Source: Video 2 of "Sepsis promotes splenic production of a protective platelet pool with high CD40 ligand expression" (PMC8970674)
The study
The authors use mouse models of sepsis, mainly intraperitoneal injection of cecal slurry (gut contents containing bacteria), and ask where megakaryocytes reside and make platelets during acute inflammation, comparing several organs.

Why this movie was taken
It is the bone marrow part of that comparison. Living, anaesthetised Pf4-mTmG mice were imaged by two-photon microscopy through the skull (calvarium) 5 days after injection of saline (control) or a nonlethal dose of cecal slurry. Green (membrane GFP, switched on by Pf4-Cre) marks megakaryocytes and platelets; red (tdTomato) marks other cells. The file opens with a text card for the saline control; the closing view has saline on the left and cecal slurry on the right. White arrowheads are the authors' marks for platelet-producing megakaryocytes. Z-stacks covered 10 µm depth; a Gaussian filter was applied. Scale bars 30 µm. Each panel has its own small clock, reading about 29 min in the last frame; the frame interval is not stated.

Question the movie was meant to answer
How do megakaryocytes and their platelet release in the bone marrow compare between saline-injected and cecal slurry-injected mice?

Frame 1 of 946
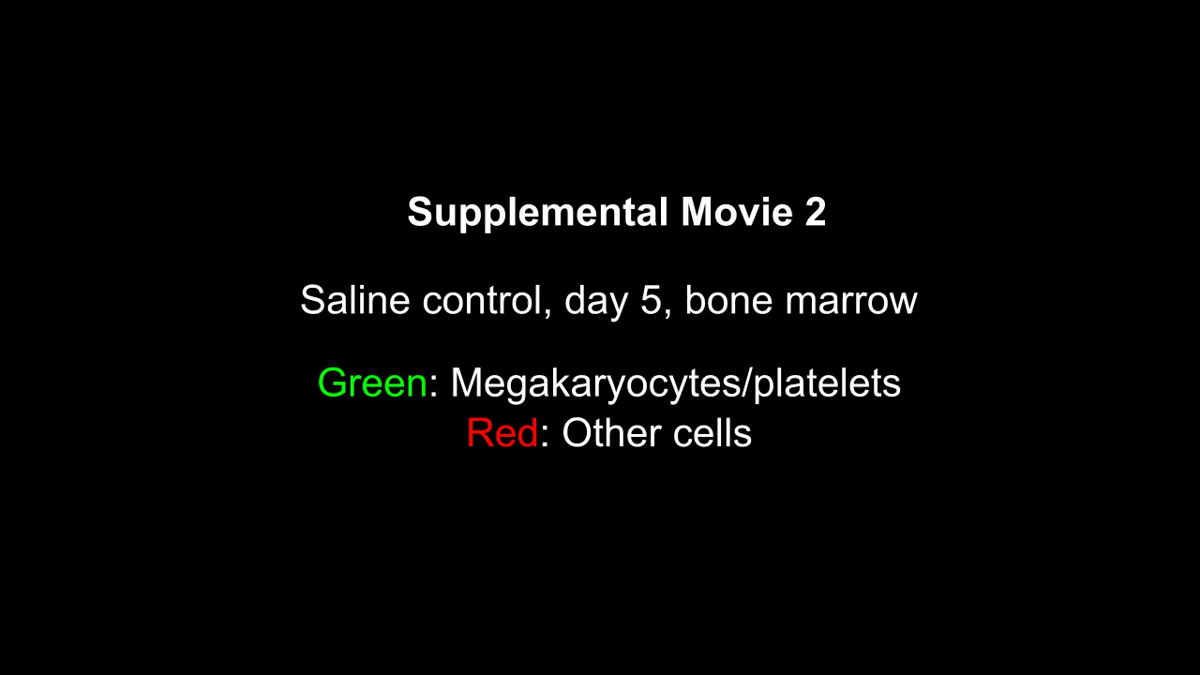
Megakaryocytes are the very large, polyploid cells of the bone marrow that make platelets. They mature among densely packed blood-forming cells and typically settle against sinusoids, the thin-walled, leaky vessels that drain the marrow. Work in other mouse studies shows them pushing microtubule-driven extensions, proplatelets, through the sinusoid wall, where flowing blood shears off fragments that become platelets; whole pieces of cytoplasm can also be shed. Thrombopoietin sustains this output, and inflammation can alter it, since sepsis consumes platelets while cytokines act on megakaryocytes and their progenitors.

In these Pf4-mTmG mice, Pf4-Cre switches the lineage from membrane tdTomato to membrane GFP, so GFP should outline megakaryocytes, their extensions and the platelets they release, against tdTomato in other cells. Pf4-Cre is not perfectly lineage-restricted, so large size and shape help confirm identity. The experiment asks whether, five days after a nonlethal cecal slurry, marrow megakaryocytes differ in number, form or platelet release from those of saline-injected mice.

No cells are visible yet: the card only announces the day 5 saline marrow. That animal supplies the baseline, probably near steady-state platelet production, but this frame cannot show it.

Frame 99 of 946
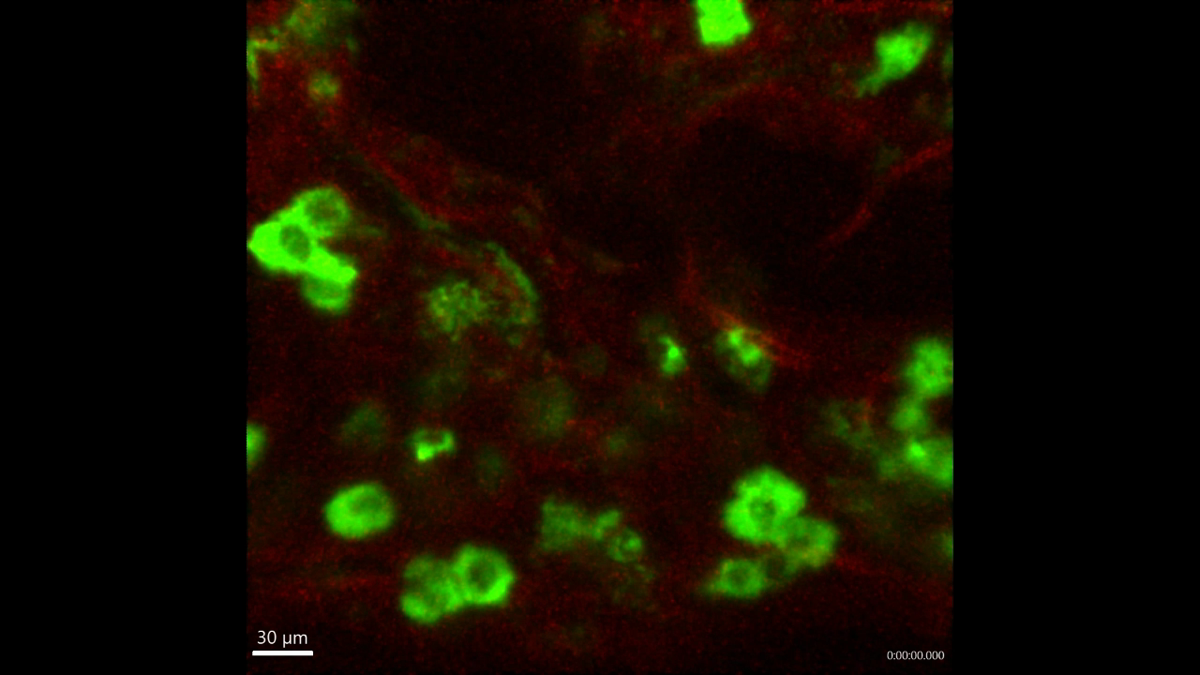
The saline marrow holds many mature megakaryocytes at clock zero, scattered singly and in small clusters. The largest are about 35-40 µm across, far bigger than ordinary marrow cells, which supports their identity as polyploid megakaryocytes. Membrane GFP fills their cytoplasm around a dark nucleus, as expected if it labels the demarcation membranes, the internal membrane store that later covers new platelets.

Most have compact, rounded outlines, so they are probably maturing or resting rather than shedding. A few differ: one tapers at one end, and a thin, curved GFP-positive band lies beside a mottled cell, near tdTomato strands that are probably vessel wall. That band could be a proplatelet or a megakaryocyte flattened along a sinusoid; without a vessel dye or a second time point, neither can be confirmed. The small, irregular bright bodies may be fragments, partly sectioned megakaryocytes or other Pf4-Cre-labelled cells. No platelet release can be judged yet.

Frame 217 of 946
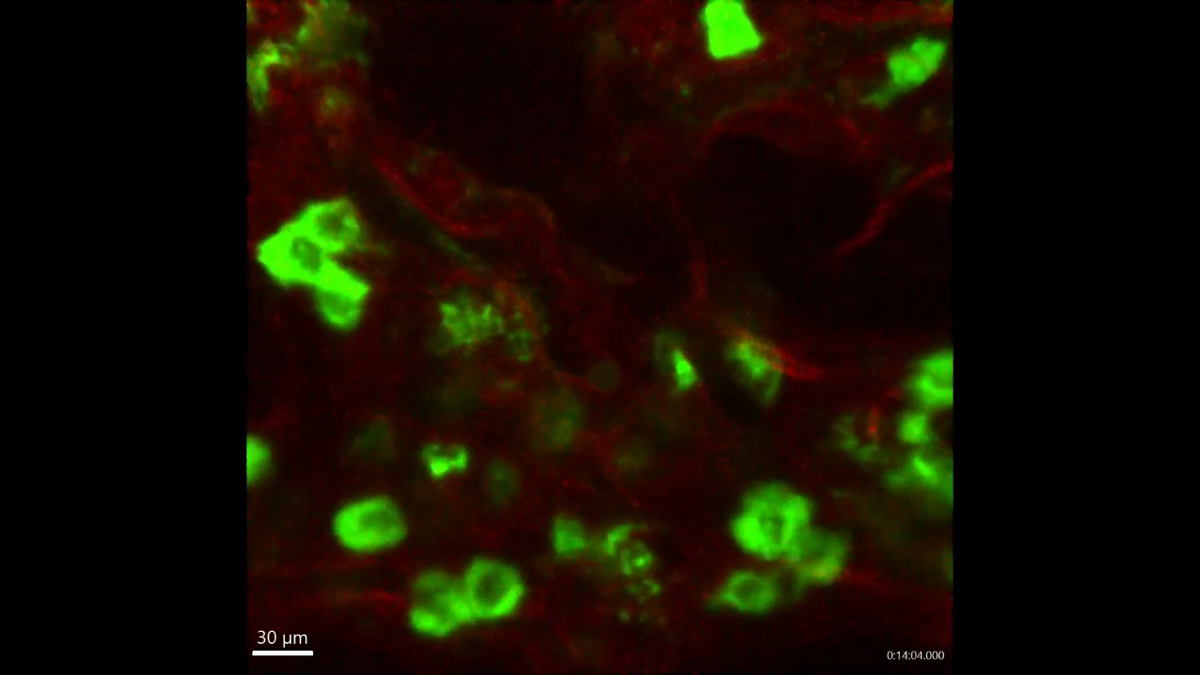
Most megakaryocytes in the saline marrow stay put and hold their shape over 14 minutes, as expected if only a small fraction are shedding at any time in a near-resting marrow. The rounded pairs and clusters neither extend processes nor visibly shrink.

Two sites change. The GFP-positive band beside the mottled megakaryocyte sharpens into a thin strand along the tdTomato-lined border, persists to about 9 minutes, then largely fades by 11-14 minutes. A proplatelet released into a sinusoid would do this, but the tdTomato membranes also sharpen as the tissue shifts, so the strand may simply have left the imaged depth. Its parent cell remains.

In the lower group, a bridge of GFP-positive material thins until one compact cell stands apart, while ring-like pieces about 5 µm across become clearer beneath its neighbour. This could be a megakaryocyte fragmenting. The pieces exceed normal mouse platelets, so large cytoplasmic fragments or cell death with debris uptake are possible. Platelet release remains unproven.

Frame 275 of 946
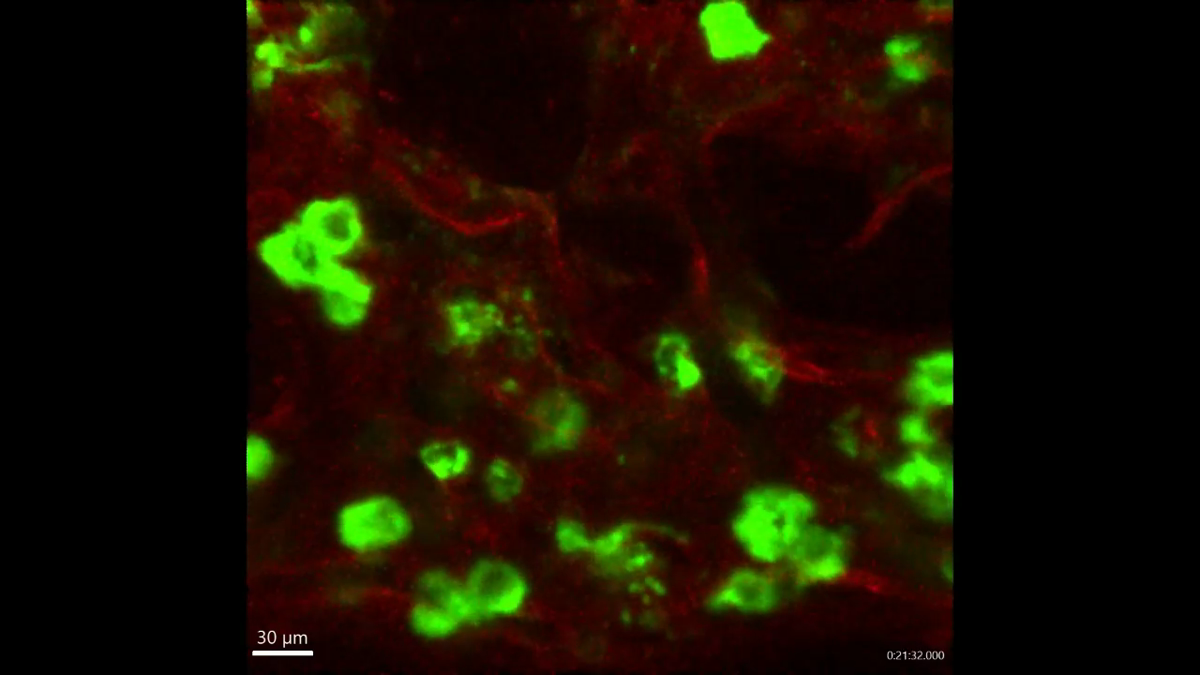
Most of the change in the saline marrow between 14 and 21.5 minutes probably comes from tissue sliding steadily through the imaged slab, with a few megakaryocytes remodelling on top of that. Dim megakaryocytes brighten and vessel-like tdTomato membranes sharpen together across the field, which independent cells would not do.

The lower-group cell now has a thin, curved GFP-positive process about 30 µm long at its upper edge, with small pieces beneath it. The arc was already faint at 10-14 minutes and strengthens as its surroundings do, so it is probably coming into view rather than growing. It could still be a standing proplatelet. No piece detaches into flow, and death with debris remains possible. The compact cell beside it is joined to it again, so their earlier separation was probably a depth change.

The tapered cell near the upper edge is the better candidate for true movement: an upper lobe splits from its body and swings from one side to the other between about 17 and 21.5 minutes. Its lost tail and smaller body could be drift, as could the beads resolving in the mottled and corner cells. Baseline platelet production is plausible, not proven.

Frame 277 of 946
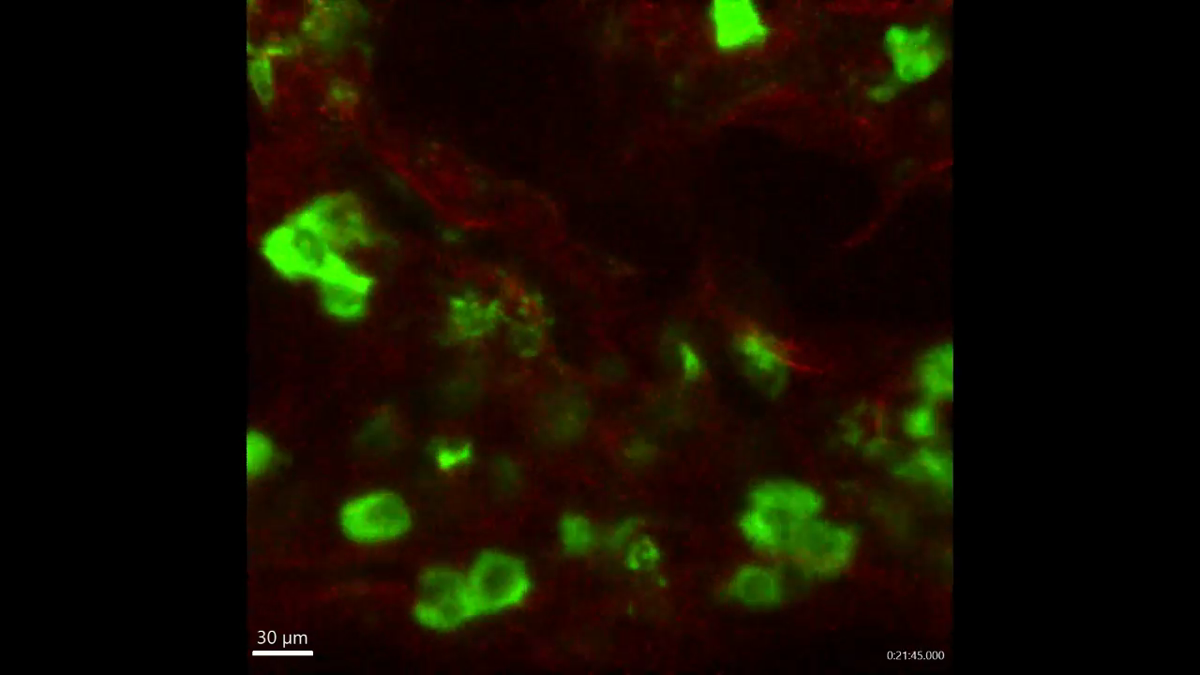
The marrow as a whole has jumped relative to the imaged slab, so few of these changes can be credited to megakaryocytes. Within 13 seconds, cells in every part of the field change outline together: one ringed megakaryocyte is reduced to a sliver, several dim cells nearly vanish, and the vessel-like tdTomato strands thin or fade. The scene now matches that of about 11-13 minutes best, so the jump undoes the preceding slow drift. Refocusing by the operator could do this, as could a slip of the skull.

This return gives a useful test. The lower cell's curved process shrinks to the short arc seen earlier at this level, so it probably never grew or broke off; the pieces look like a mottled, rounded body about 15 µm across, keeping death with debris uptake as open as proplatelet formation. The tapered cell regains a broad body and tail, so its shrinkage was a depth effect. Its upper lobe, however, stays swung to the opposite side, so that movement was real. The strand by the mottled cell, still faint at this level around 12 minutes, is now largely gone, which favours true loss over simple defocus. The large rounded clusters persist, consistent with mostly non-shedding cells.

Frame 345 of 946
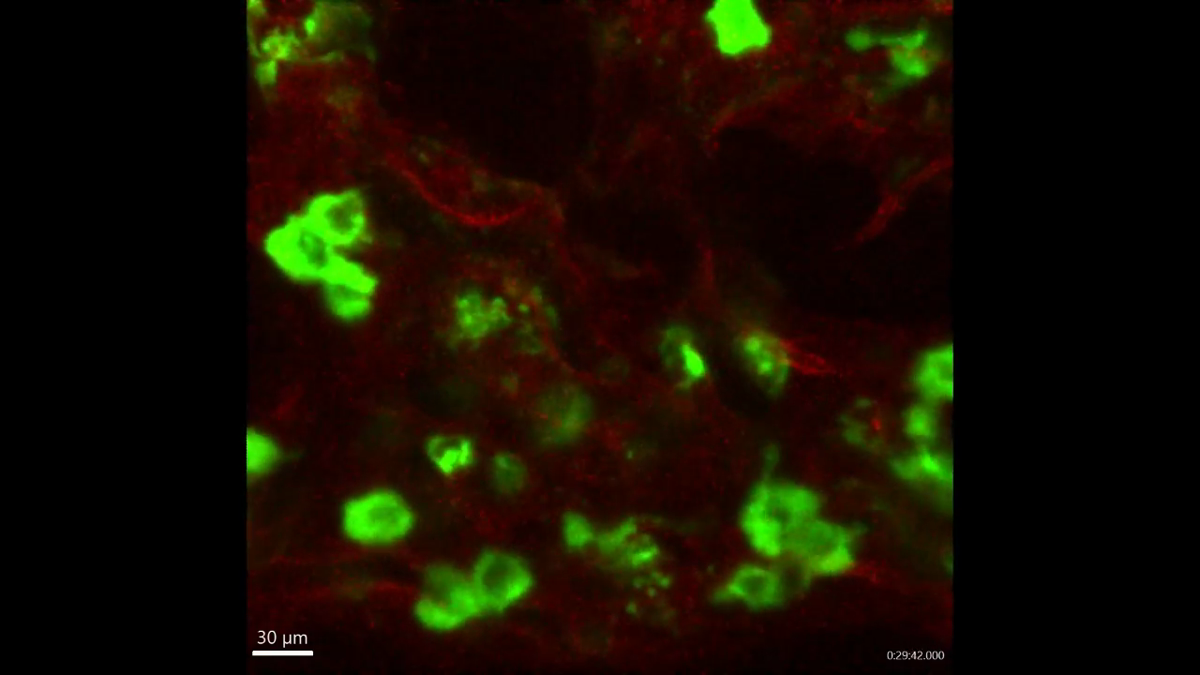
Two saline megakaryocytes are now extending processes, while most stay compact and in place. In the tailed megakaryocyte near the upper edge, the lobe that had swung round moves outward from about 22 minutes, draws clear of the body by 24 minutes on a thinner shaft, and lies about 20 µm farther out by 28-30 minutes. On top of the large right-hand cluster, a bump of about 5 µm at 24 minutes becomes a thin process of about 10 µm by 25.5 and 17 µm by 29.7 minutes. Both advance at roughly 2.5 µm per minute, with the swollen tip and thin shaft expected of a proplatelet.

Depth drift alone is a poor rival. The slab slides again the way it did before the jump, so a left-hand megakaryocyte shows its nuclear ring and tdTomato strands sharpen, but the cluster carried no such process when similar levels were imaged earlier.

The lower-group cell shows the opposite: its pieces, several about 3-5 µm across, and a weaker arc come back much as they looked before the jump. They are probably standing structures re-entering view, not new breakup. No piece is swept off, so release into blood is unproven, and active production appears limited to a few cells.

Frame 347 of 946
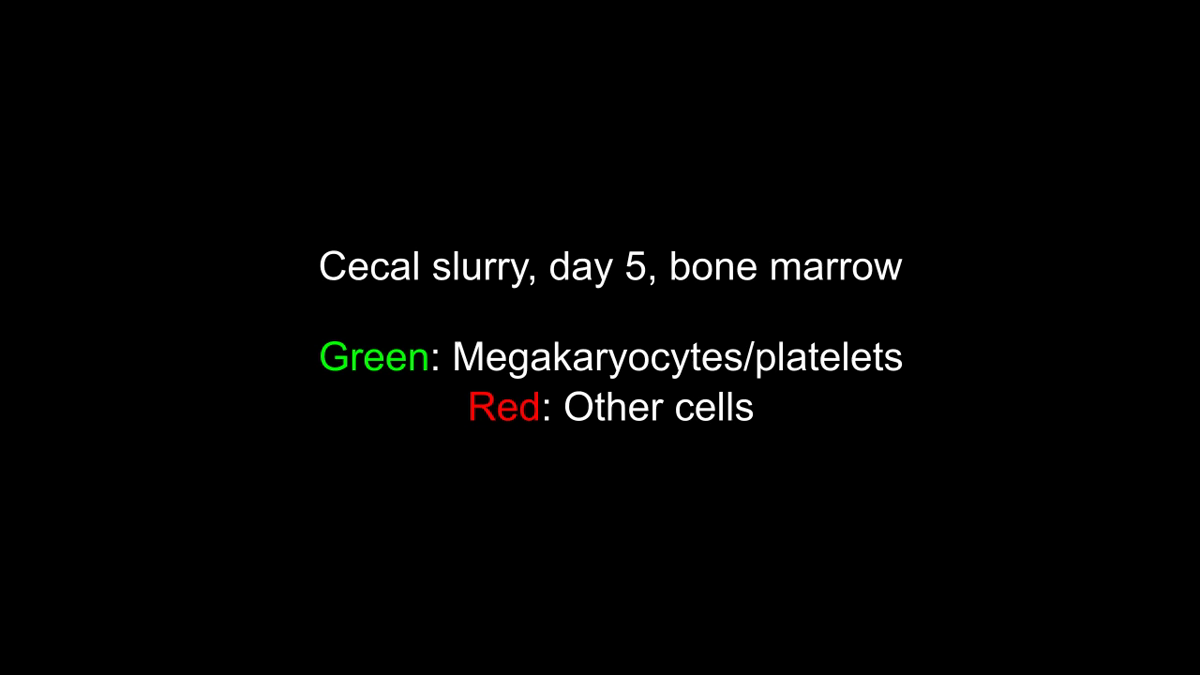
The movie now turns from the saline marrow to that of a mouse five days after cecal slurry; this card shows no cells, so nothing can yet be said about the septic response. The saline baseline is many megakaryocytes, mostly compact and stationary over about 30 minutes, with a few possible proplatelets and one fragmenting cell, but no proven release into blood.

Gut bacteria in the peritoneum cause systemic inflammation and platelet consumption. In other studies, IL-6 raises liver thrombopoietin, IL-1α can drive megakaryocyte rupture, and inflammation pushes megakaryocyte-primed stem cells to mature. Since mouse megakaryocytes take days to mature, day 5 could catch a replenishing wave. Marrow output could equally be unchanged or suppressed, with other organs such as spleen or lung contributing more.

More extensions or fragmenting cells would support raised marrow output, provided they grow or detach independently of depth shifts. One field per condition cannot establish a difference in number.

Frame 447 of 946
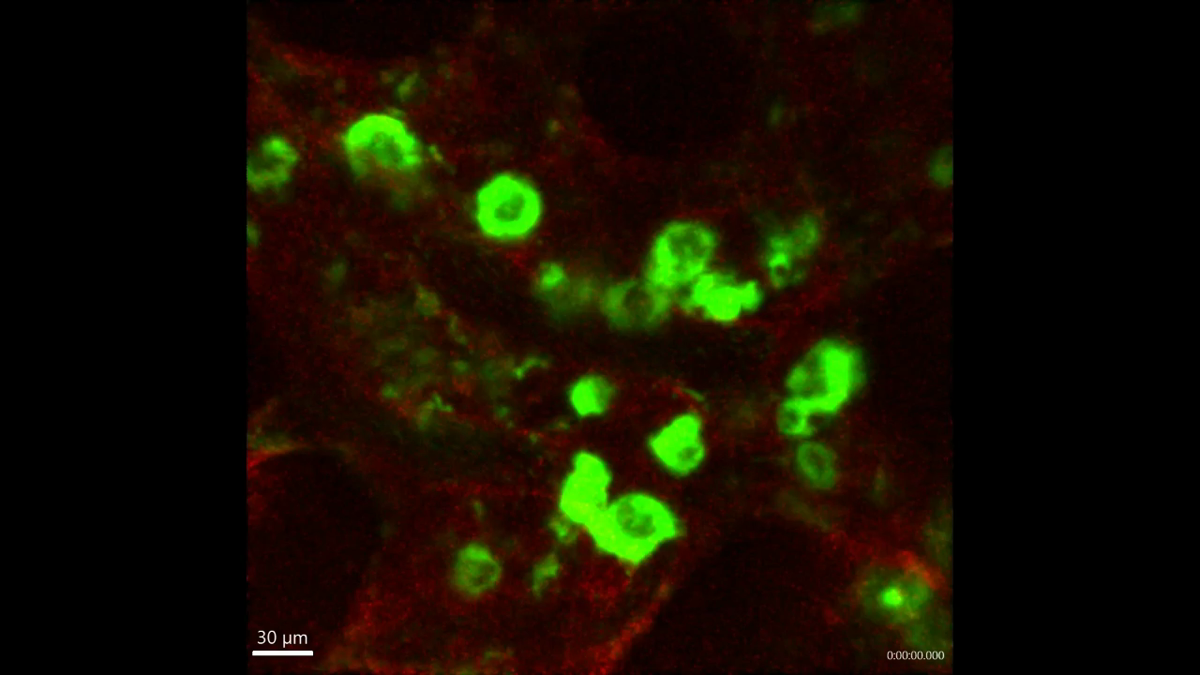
Five days after cecal slurry, the marrow still holds a substantial population of mature megakaryocytes, so the septic challenge has not emptied this niche. At clock zero the largest are about 30-40 µm across, with GFP-rich cytoplasm around a dark, sometimes lobed nucleus, much as in the saline animal. Smaller GFP-positive cells of about 20 µm could be younger megakaryocytes, which a replenishing wave would supply, or large cells cut near their edge.

Most have compact outlines and no long proplatelet. Several line a dim corridor edged by tdTomato that is probably a sinusoid, where they would be placed to release platelets. One beside it is knobbly, and another carries a ring-like lobe, either of which could be early budding or a touching neighbour. A short GFP-positive sliver along a tdTomato border and a patch of faint, irregular pieces could be fragments, platelets or other Pf4-Cre-labelled cells such as macrophages. Output cannot be judged from one time point.

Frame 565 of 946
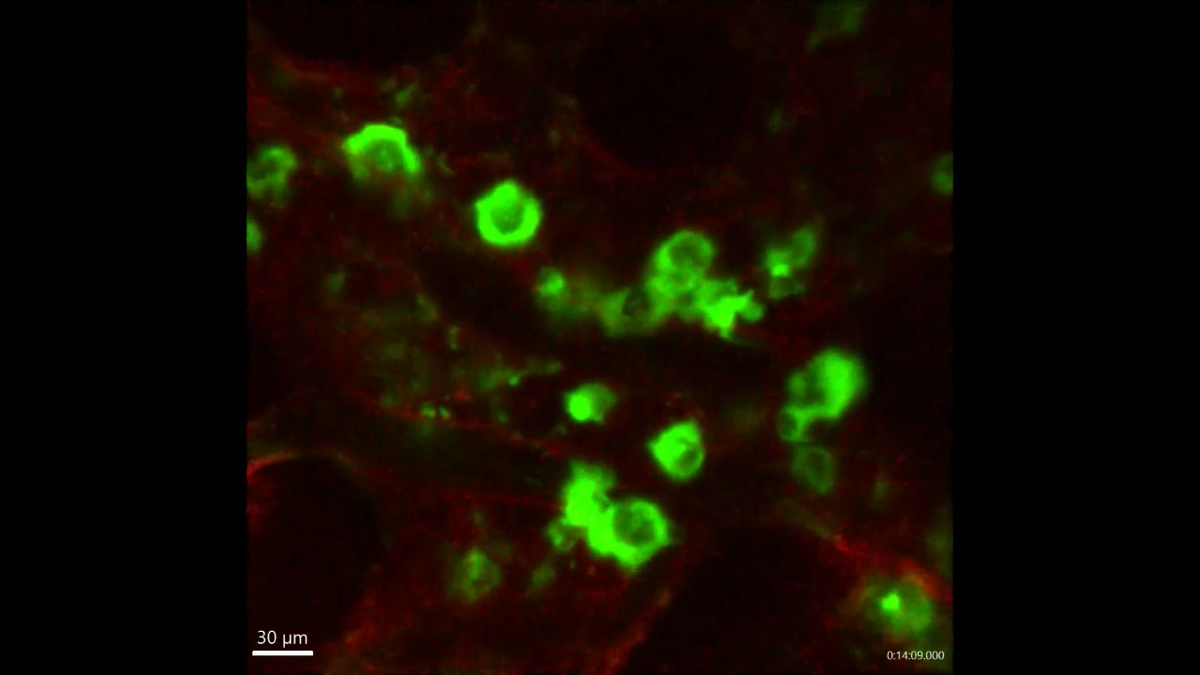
One megakaryocyte in the septic marrow is now probably making a proplatelet. The knobbly cell bordering the dark corridor becomes ragged, and by about 7 minutes it puts a short point into that space. By 9-12 minutes this is a thin, hooked process, and at 14 minutes a faint tail trails along the corridor, roughly 15-20 µm from the body. Sliding microtubules would drive such extension.

The corridor is very probably a perfused sinusoid: GFP-positive flecks appear in it, and in a second corridor, for single time points and are gone at the next, as circulating platelets or small fragments would be, while neighbouring tissue shows almost none. Flow could therefore bend the process along the vessel. This supports early budding over a touching neighbour, but no fragment is seen leaving this cell.

The upper cell of the lower pair also changes, its smooth top breaking into lobes from about 7 minutes, possibly early shedding. The tissue drifts a few micrometres and the signal dims slowly, so depth may contribute, but nearby rounded megakaryocytes keep their shape, favouring local remodelling. Most cells remain compact, much as in the saline marrow.

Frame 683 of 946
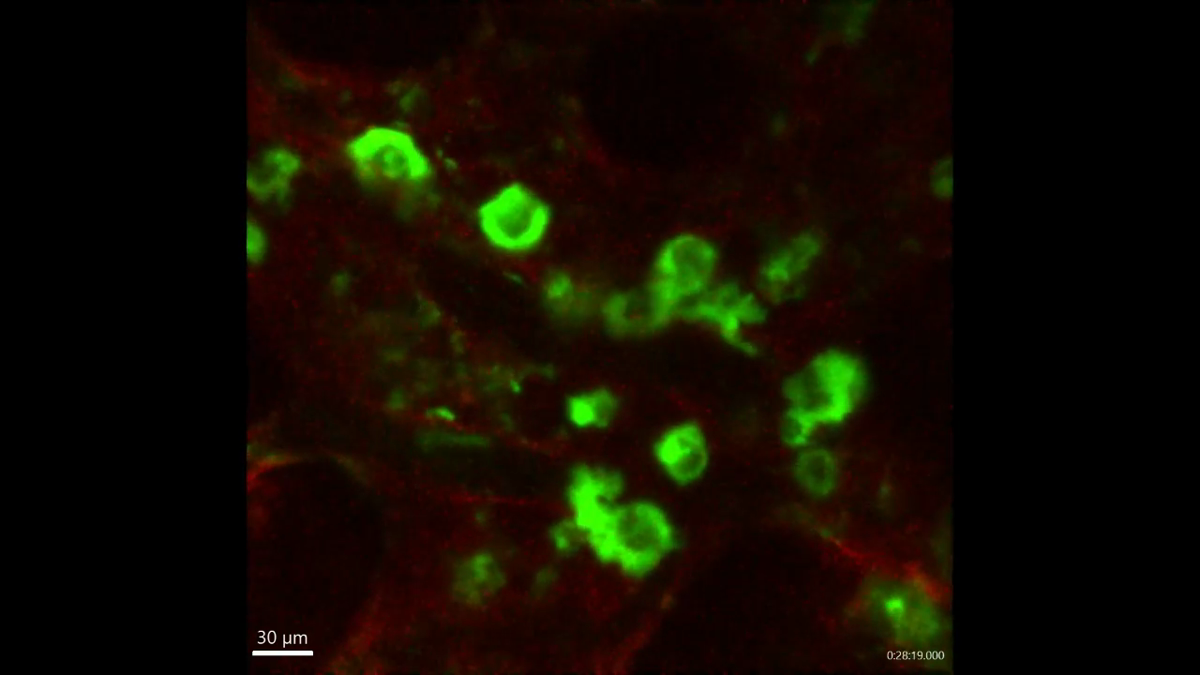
A GFP-positive piece now travels through a septic sinusoid, the nearest thing to platelet-producing material entering blood in this recording. From about 18 minutes a small spindle, roughly 8-10 by 5 µm, appears at the vessel edge below a ringed megakaryocyte with a faint skirt of GFP-positive material. It pauses near 21 minutes, then slides along the wall, covering about 45 µm by 24.4 minutes before blurring out of view, and a fainter strand follows. Near 7 µm per minute is far too slow for free flow; a fragment dragged along endothelium, the tip of a dim proplatelet, or a crawling Pf4-Cre-labelled leukocyte would fit. Its separation from the ringed cell is not seen.

In the second corridor, a blurred GFP-positive spot present from the start draws out from about 23-24 minutes into a rod about 40 µm long by 28 minutes. One end stays at the spot, across the vessel border from a short bright sliver, so a proplatelet lengthening from a fixed base fits better than a lodged fragment.

The megakaryocyte beside the first corridor shortens its tail to a stub by 18-20 minutes, then grows a thicker hooked process of about 14 µm. It stays attached, and most megakaryocytes stay compact.

